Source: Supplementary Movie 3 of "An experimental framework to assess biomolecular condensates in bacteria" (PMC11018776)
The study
The authors express fluorescently tagged proteins in E. coli and test whether the bright spots (foci) they form are reversible condensates or insoluble aggregates, using changes in concentration, cell shape, temperature and other conditions.

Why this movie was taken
It is the control for a cell-volume test. E. coli BL21 cells carry mNG-cI-agg, a truncated, mutated Lambda cI repressor fused to mNeonGreen and chosen as a known insoluble aggregator; expression is induced with IPTG and arabinose. The cells are treated with A22 (10 µg/ml), an MreB inhibitor used to change cell shape and increase volume. A companion movie shows mNG-McdB, the protein of interest. Left panel: phase contrast (gray); middle: mNeonGreen (green); right: merge, with phase contrast apparently in blue. The printed clock runs from 00:00 to 16:00, read here as hours:minutes, so 193 frames are about 5 min apart. The scale bar is stated as 2 µm, but looks long for that relative to the cells, so treat it with caution.

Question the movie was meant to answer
Where is the mNG-cI-agg signal in the cells over time, and does its distribution change as cell shape and volume change under A22?

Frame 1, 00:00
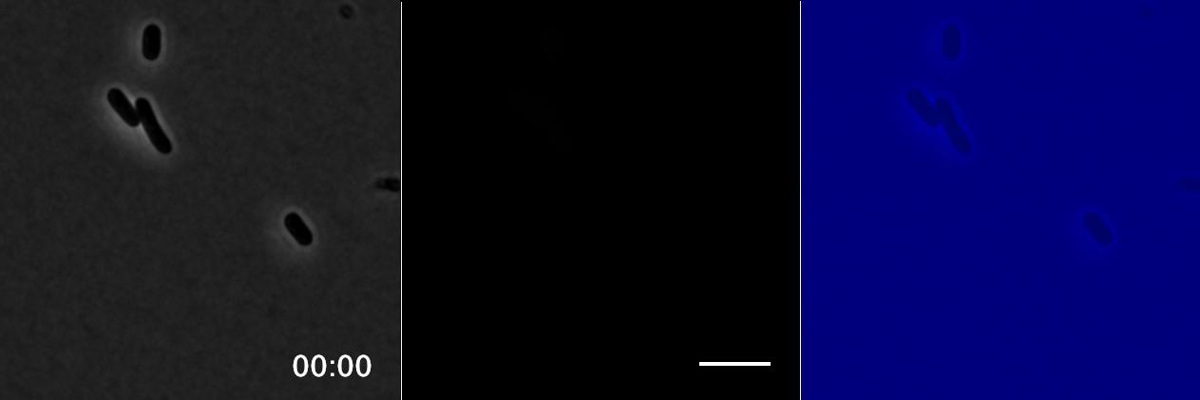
These E. coli cells are still rods with almost no detectable mNG-cI-agg, so the frame gives a baseline for both shape and expression. In a normal rod, MreB filaments beneath the inner membrane guide the wall-building enzymes so that new peptidoglycan goes into the side wall. The cell lengthens at constant width, then FtsZ directs division at midcell. A22 blocks MreB; in other work, E. coli so treated become wider and rounder (PMC12528386), gaining volume as they keep growing.

The experiment uses that volume gain to challenge the fusion protein. A condensate in equilibrium with soluble protein should shrink or dissolve if dilution takes its concentration below saturation. An insoluble aggregate should persist, although continued synthesis under IPTG and arabinose could offset dilution. Misfolded aggregates in E. coli usually collect at the poles, because crowding by the nucleoid excludes them from the cell centre (PMC3636022).

Here four phase-dark cells, two of them touching, have smooth, parallel sides and rounded ends, so MreB loss has not yet visibly altered the wall. The mNeonGreen channel is nearly black, with only the faintest trace over the touching pair and its near neighbour, none over the isolated cell, and no foci. Probably induction has only begun, and the fluorophore must also mature, so absence of signal does not prove absence of protein.

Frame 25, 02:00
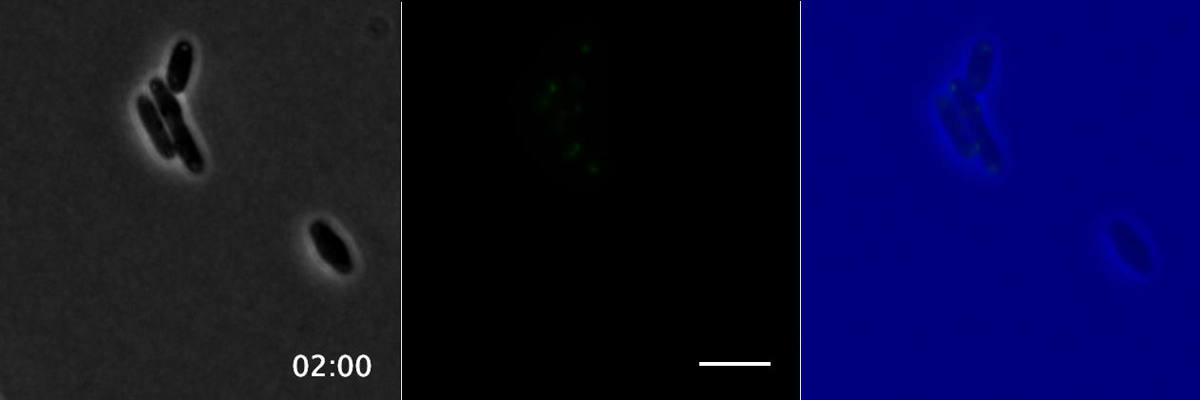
The three neighbouring cells have now made enough mNG-cI-agg for it to assemble into foci. The first faint spots emerge by about 01:00 and brighten through 02:00, with little diffuse signal, so much of the detectable protein seems to cluster as it accumulates. Some foci sit at poles, others along the cell length, perhaps in gaps between nucleoids. Small phase-bright dots now mark several poles, and some match foci, as expected if the protein packs into dense, refractile inclusions.

All four cells have lengthened and thickened without visibly separating into daughters. The isolated cell has become broad with tapered ends, an early sign of MreB loss. The longest cell has a narrowed, uneven middle, probably an early septum that A22 may be distorting. The isolated cell shows no detectable mNG-cI-agg, not even the faint diffuse trace seen in its neighbours, perhaps from failed induction or plasmid loss, so widening does not require foci. Foci grow despite rising volume, but ongoing synthesis could offset dilution, so this does not yet prove insolubility.

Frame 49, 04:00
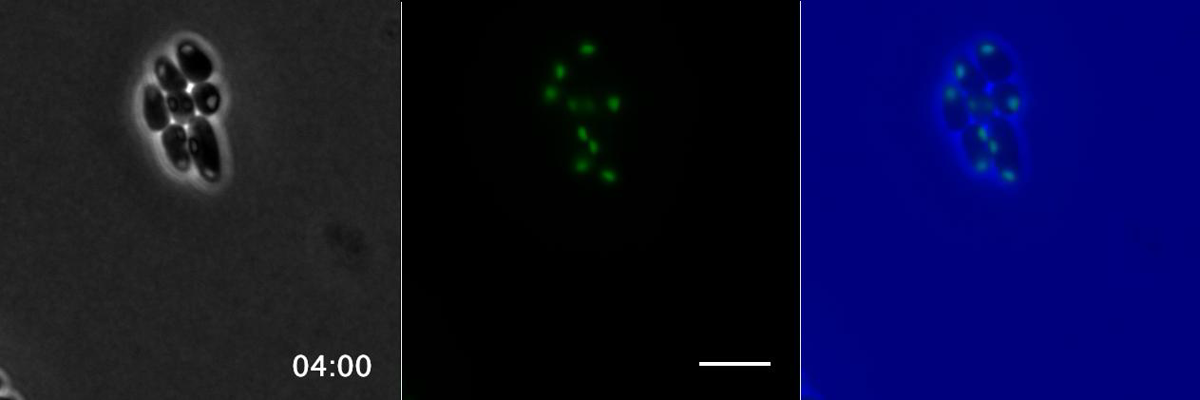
The mNG-cI-agg foci keep growing while the cells widen and divide, and they are passed on intact rather than dissolving. Each focus brightens roughly where it formed, with little signal between foci, and many coincide with enlarging phase-bright or dark-rimmed bodies, as expected for dense inclusions. This fits insolubility, but continuing synthesis still feeds the foci, the total signal of the cluster rising about sixfold in these two hours, so reversibility remains untested.

The three clustered cells have become seven shorter, stouter cells. The longest splits by about 03:20 at its narrowed middle. Its upper daughter and the other two cells then divide by 04:00. FtsZ-driven division therefore continues despite A22, but one division is unequal, leaving a small round daughter with a large inclusion, perhaps because altered geometry misplaces the septum.

The isolated cell swells, loses its phase density around 03:00 and leaves a faint ghost, indicating lysis. Its weakened wall probably failed; with no detectable foci, aggregation is an unlikely cause.

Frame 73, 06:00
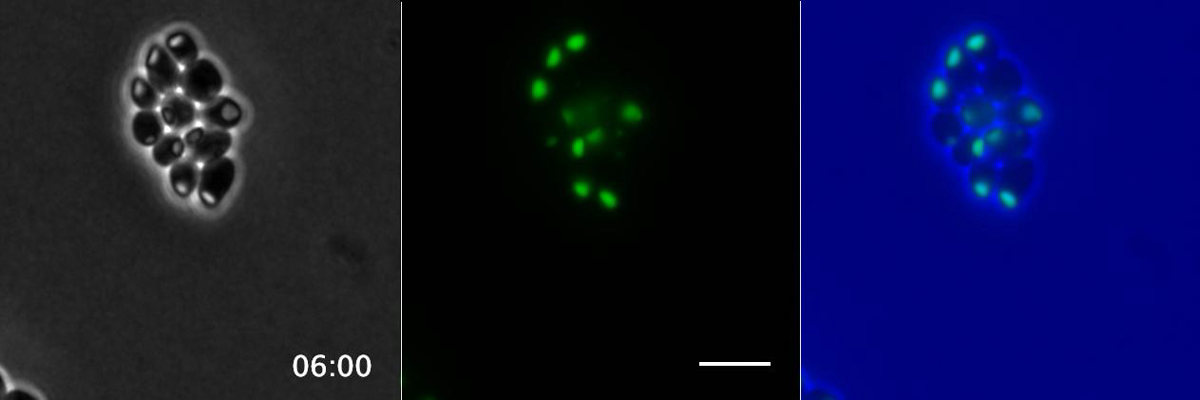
Division is now partitioning the mNG-cI-agg inclusions according to where they sit. Seven cells become eleven as four divide, mostly between about 04:40 and 05:20. In the two lower divisions each daughter receives a deposit, but in the other two one sister gets none: the uppermost cell pinches off a small daughter carrying the polar inclusion, while its larger, rounder sister has no detectable focus. A soluble pool should reach both sisters, so the dark one suggests that little fluorescent protein was free, within this display's sensitivity.

The inherited foci brighten and their phase-bright cores enlarge, probably because they capture newly made protein. One daughter of the left-hand division starts almost dark, then gains a faint focus by 05:40–06:00, so new aggregates can probably nucleate where no large one was inherited.

The central cell keeps widening without dividing. It holds two dark-rimmed inclusions at first; from about 05:05 to 05:45 one of them loses its rim and its fluorescence spreads into haze, while the other stays sharp. Losing definition in both channels together fits a deposit carried out of focus, though partial dissolution cannot be excluded. Elsewhere, rounding does not disperse the foci, although synthesis still feeds them.

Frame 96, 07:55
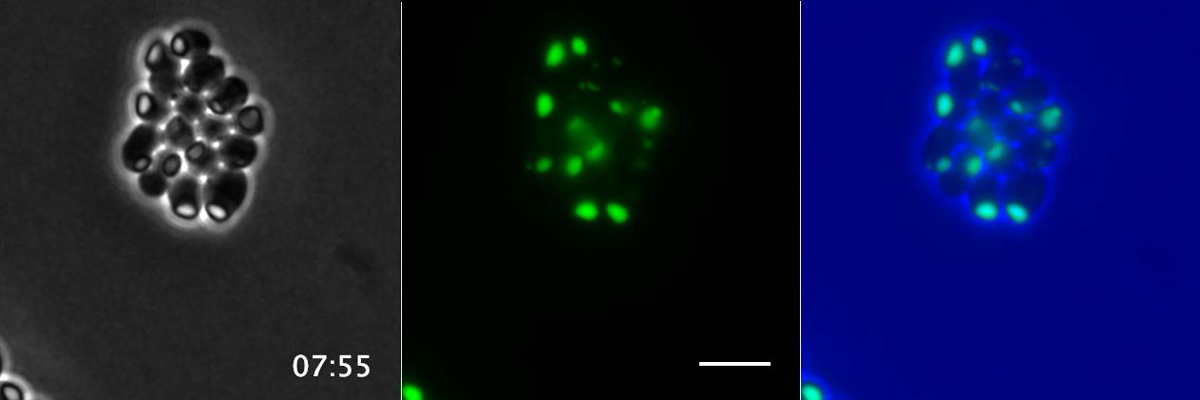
The mNG-cI-agg inclusions are being concentrated into a few cells while division keeps producing sisters with little or no detectable aggregate. Five completed divisions and a sixth closing septum take the cluster from eleven cells to about seventeen. In several, the septum closes beside the inclusion: the right-hand cell leaves one small daughter almost filled by its inclusion and an inner sister without a large one. Solid material too big to cross the septum would segregate this way.

The large cell that had no detectable focus at 06:00 reveals a compact focus and a phase-visible inclusion at its edge by 06:30, before it divides near 07:15. A faint, blurred patch had been building there, and the sharpening takes only about ten minutes, while several smaller foci appear alongside. That is too abrupt for gradual growth, so a deposit formed earlier probably moved into focus; how and where it arose is not shown.

The central cell was delayed, not blocked, since it divides by 07:55. Its remaining sharp inclusion begins to blur in both channels from about 07:30, adding to the haze, which again suggests movement out of focus. Other foci do not disperse as the cells round, though synthesis continues, so insolubility remains supported rather than proven.

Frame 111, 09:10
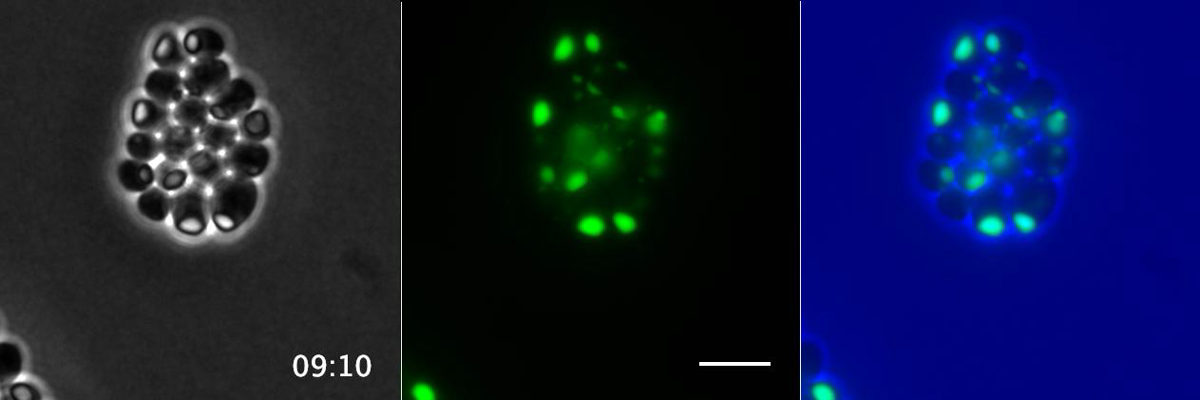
The cells now mostly enlarge and round up, the cluster's footprint growing by nearly a fifth, while division slows. The upper-left septum, already forming, closes by about 08:20, and the left-hand cell constricts by 08:10 and separates by 08:20, bringing the cluster to about eighteen. Its large mNG-cI-agg inclusion goes entirely to the lower daughter, and the upper one gets no comparable deposit. That inclusion then shifts from the lower end to the inward-facing side, probably because the daughter rotates while staying attached to its solid cargo, although movement within the rounded cell is possible.

The other large inclusions keep their compact form and position as their hosts swell. Several small foci in the upper cells become more distinct, and a tiny dark-rimmed body becomes distinct there near 09:00, consistent with continued new aggregation.

The central cell's own focus fades into haze by about 08:45 as the cell turns pale and grainy, and its neighbour's inclusion then blurs in both channels. The focus loses about 40% of its peak from 07:20, but the light around it falls much less, so the signal mostly spreads out. Together with the softened phase image this points to cells pushed out of focus; early envelope failure or partial dispersal cannot be excluded.

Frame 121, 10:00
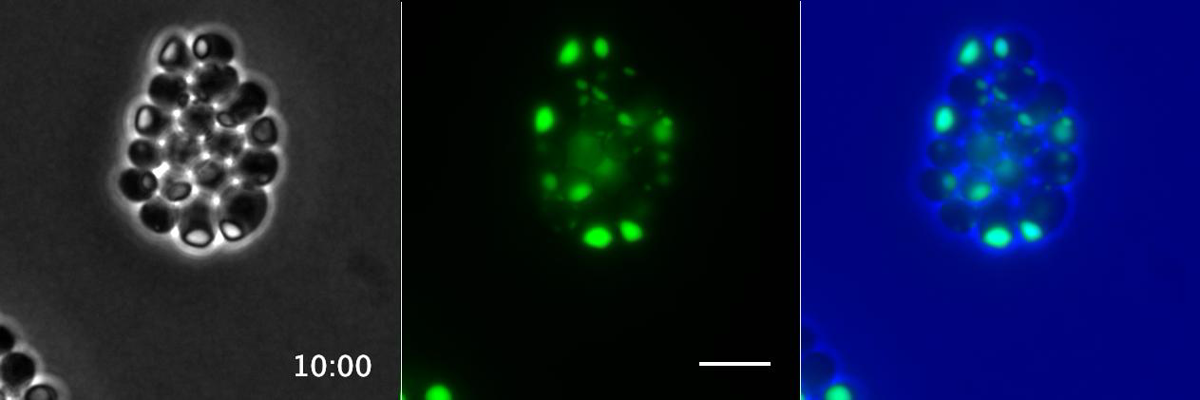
The mNG-cI-agg inclusions keep accumulating protein while the cells that hold them enlarge only slightly, so synthesis is outpacing growth. Over these 50 minutes the cluster's footprint grows by about 6% but its total fluorescence by about 17%, and the largest inclusion widens similarly. New protein is therefore still feeding the deposits and could mask dilution. No cell clearly completes a division and the count stays near eighteen. Crowding, nutrient limits, the protein burden or A22-distorted septation could each contribute, and the frames cannot separate them.

The large inclusions keep their compact shape and place against the envelope; several are bright enough to clip the display, so constant brightness would mean little. A liquid-like body could also look steady, so stability alone does not settle its material state. Several small foci in the upper cells stay separate rather than merging, which fits solid deposits but proves little where they lie in different cells. The dark-rimmed bodies beside them become slightly clearer, probably through continued slow aggregation.

The central cell remains pale, grainy and hazy but does not collapse into a ghost, which weakens the idea of rapid envelope failure. Its haze does not clearly spread further, so progressive dispersal gains no support.

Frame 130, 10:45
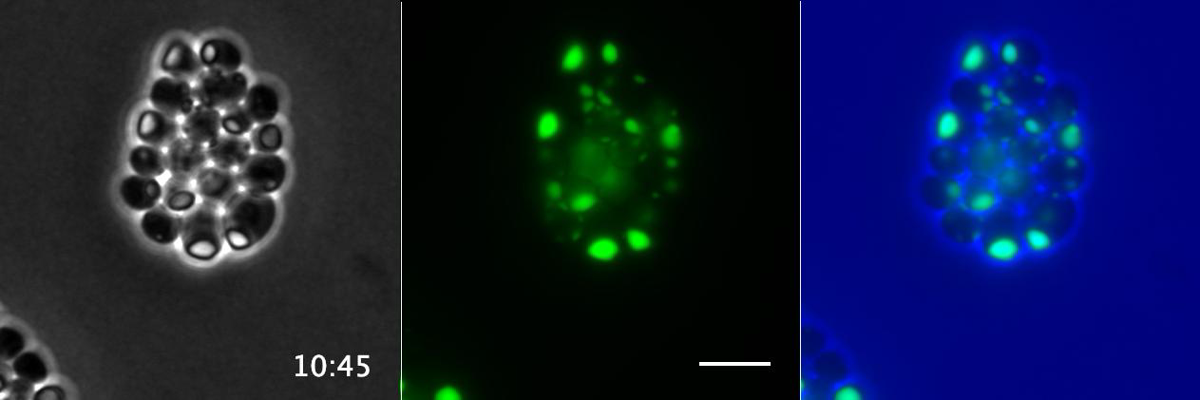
Division has not stopped. The upper-right cell appears to pinch into two by about 10:45, leaving an inner daughter with a compact mNG-cI-agg inclusion and a rounder outer sister with only faint haze and perhaps tiny foci. The deposit keeps its shape as the septum apparently closes beside it, repeating the unequal inheritance seen earlier and again suggesting that little fluorescent protein is free to be shared.

The inclusion in the small right-hand cell was blurred and overlapped by a smaller focus. Between 10:30 and 10:40 it becomes brighter and more sharply bounded, while other foci stay much the same. Most likely the cell or its cargo rolled into focus as its neighbours pushed on it; contact between two deposits is possible, but sudden synthesis is unlikely.

The uppermost foci still sit close together without merging, and the central haze neither spreads nor clears. Rounded cells therefore still show no clear dissolution, with ongoing synthesis as the remaining caveat.

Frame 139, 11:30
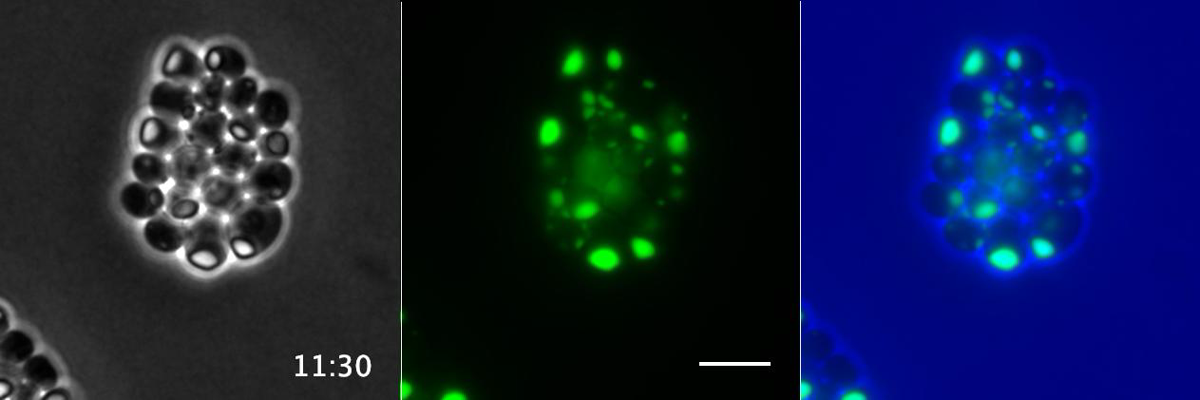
Division continues slowly under A22. The broad cell near the top of the cluster, already two-lobed at 10:45, deepens its constriction around 11:10 and appears as two rounded daughters by 11:30. FtsZ-driven septation therefore still works more than eleven hours in. The outer daughter keeps a small mNG-cI-agg focus near its far edge. The other upper foci stay grouped beside the inner daughter and its neighbour, apparently without being redistributed as the septum closes. Small deposits seem to be partitioned by where they happen to sit, as large ones are.

The large undivided cell at the lower edge enlarges slightly, yet its inclusion stays compact at one corner, so modest swelling again brings no visible dissolution.

The left-hand central cell becomes paler and rounder in outline. Swelling or envelope damage could explain this, but so could its being pushed out of focus, as probably happens to the neighbouring inclusion whose phase contrast softens. The haze does not clearly intensify, so partial dispersal remains unresolved.

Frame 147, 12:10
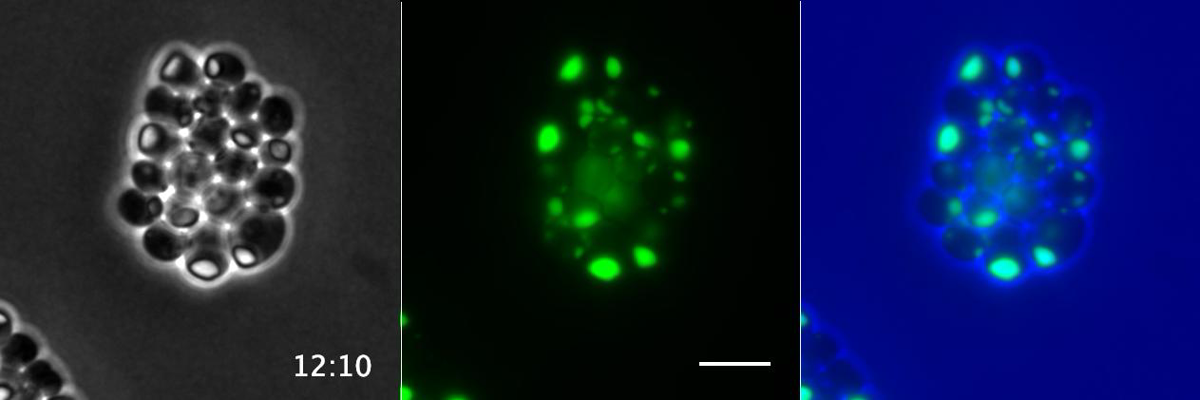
The cells and their mNG-cI-agg deposits change slowly over these 40 minutes. No division is completed, but the upper-left cell begins to constrict, setting its deposit-bearing inner end apart from a dark outer end. The cluster's footprint grows by only about 4% while its total fluorescence rises by about 8%, so protein is still being made faster than the cells expand. Growth is probably limited by crowding, nutrients, protein burden or A22, which these frames cannot tell apart.

The large inclusions stay compact, refractile and pressed against the envelope, and the small upper foci remain separate. That fits solid, poorly mobile aggregates, although foci lying in different cells could not fuse even if liquid.

The small deposits are not static. The dark-rimmed body at the inner end of the upper-left cell enlarges and gains a phase-bright core as the foci there brighten, probably by capturing new protein; the one in the left-hand cell persists. With so little volume gained, dilution is weak and this interval barely tests solubility. The pale central cells neither collapse nor recover and their haze stays steady, so neither lysis nor progressive dispersal gains support.

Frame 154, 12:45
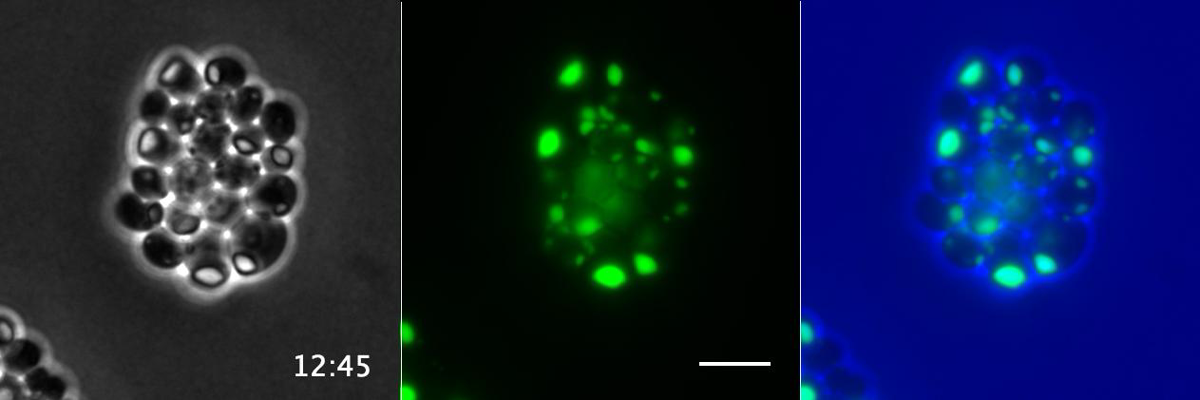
The upper-left cell completes another unequal division between about 12:25 and 12:45, so FtsZ-driven septation still works after more than twelve hours in A22. Its constriction deepens until the dark outer daughter rounds off without any detectable mNG-cI-agg focus, while the inner daughter keeps both of the cell's deposits. Those two foci lie almost touching inside one cell yet do not fuse, which argues for solid material more strongly than separation between different cells would.

Elsewhere the inclusions keep their compact form and their place against the envelope. The cluster's footprint grows by about 4% and its fluorescence by about 6%, and the large undivided lower cell goes on swelling without visible loss from its inclusion. With so little added volume, this says more about persistence than about resistance to dilution.

The central haze neither spreads nor fades, and appears to fill two adjoining rounded areas that roughly match the pale cells. That pattern would fit fluorescent protein spread through those cells, perhaps in a damaged or altered cytoplasm, but aggregates in cells pushed above or below focus could look similar. Because it does not grow at the expense of the nearby foci, it gives no sign that they are feeding a soluble pool.

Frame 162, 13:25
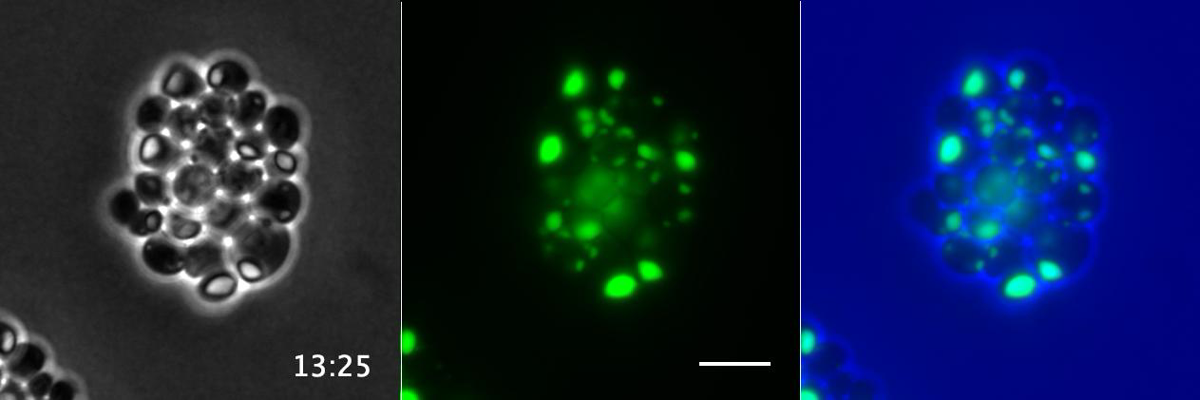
The bottom cell divides beside its large mNG-cI-agg inclusion. A notch forms near the deposit from about 12:55, and by 13:25 a small outer daughter almost filled by the inclusion has pivoted away from a rounded, darker inner sister without a comparable deposit. The elongated inclusion tilts with its daughter without spreading or fragmenting. Unchanged form during this turn fits a solid, although the tight envelope could also hold a liquid in that shape. The large lower cell beside it swells by roughly a tenth and grows paler, and probably supplies part of the push.

The left-hand cell develops a deepening notch between its dark body and its inclusion-bearing end, and looks nearly split by 13:25. This is another unequal division in progress, so septa again close beside deposits rather than through them.

The central haze now follows two rounded outlines with a dark line between them, matching the pale cells. Diffuse protein inside altered cells would do this. So could blurred inclusions, since both cells held sharp deposits that earlier lost their fluorescence focus and their phase-visible rims together. Neighbouring foci do not fade, so dissolution of those deposits is not its evident source.

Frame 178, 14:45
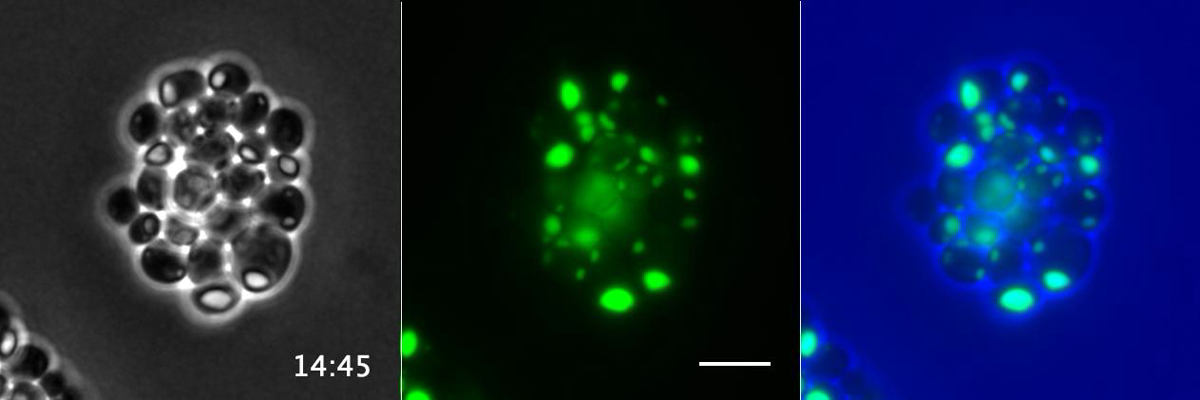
The packed cells rearrange in one abrupt step between 14:40 and 14:45. On the upper-left flank, the dark body beside a large mNG-cI-agg inclusion disappears, leaving an empty gap; the inclusion turns and moves inward, the cell above drops and the top-left inclusion tilts. Either growth-driven pushing tipped this cell on end, or it lysed and its neighbours relaxed into the space. In both cases the deposit stays compact, and after lysis that would be a severe dilution survived. The bottom cell's slow pivot, by contrast, is largely finished by about 14:20.

The left-hand division finishes by about 13:35, and only the smaller daughter holds an obvious inclusion. Daughters left without a visible focus then begin to make their own: faint spots appear in the outer upper-left daughter from about 14:15, beside a phase-bright dot, and in the dark left-hand daughter by 14:45. This gradual appearance fits fresh aggregation.

The large lower cell swells markedly, its projected area rising by about a fifth, yet its corner inclusion persists and widens. A blur at its inner side sharpens into a compact focus from about 14:05, through fresh aggregation or movement into focus. The central haze changes little, so dissolution still gains no support.

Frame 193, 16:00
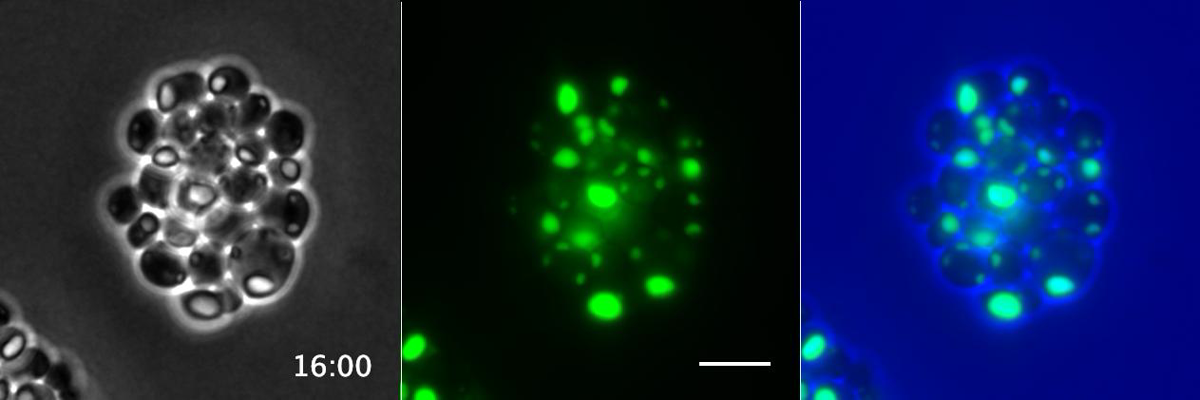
A large mNG-cI-agg inclusion has probably rolled or been pushed into focus in the pale central cell. Between 15:00 and 15:10 the haze there gives way to a compact focus as bright as the display can show, with a refractile core, and it then holds steady. The cluster's total fluorescence rises smoothly through this step, so existing signal was redistributed, not newly made. Sudden condensation of soluble protein is possible but less likely, because the phase image sharpens too and neighbours are closing the nearby gap. Much of the haze was therefore probably a blurred inclusion; some remains beside it.

The flank inclusion that lost its dark cell body at 14:45 dims by over a quarter yet stays compact and sharply bounded. A deposit no longer fed after lysis could bleach or slowly dissolve, but tilting could also dim it.

The bottom cell's inclusion stays intact while a dark lobe grows out beside it from about 15:25, probably a new daughter. Spots in the two previously focus-free daughters brighten further.

Over sixteen hours, foci form, grow and are inherited as rods become rounded cells, without clear dissolution. That fits an insoluble aggregator, though continued synthesis may have masked dilution.

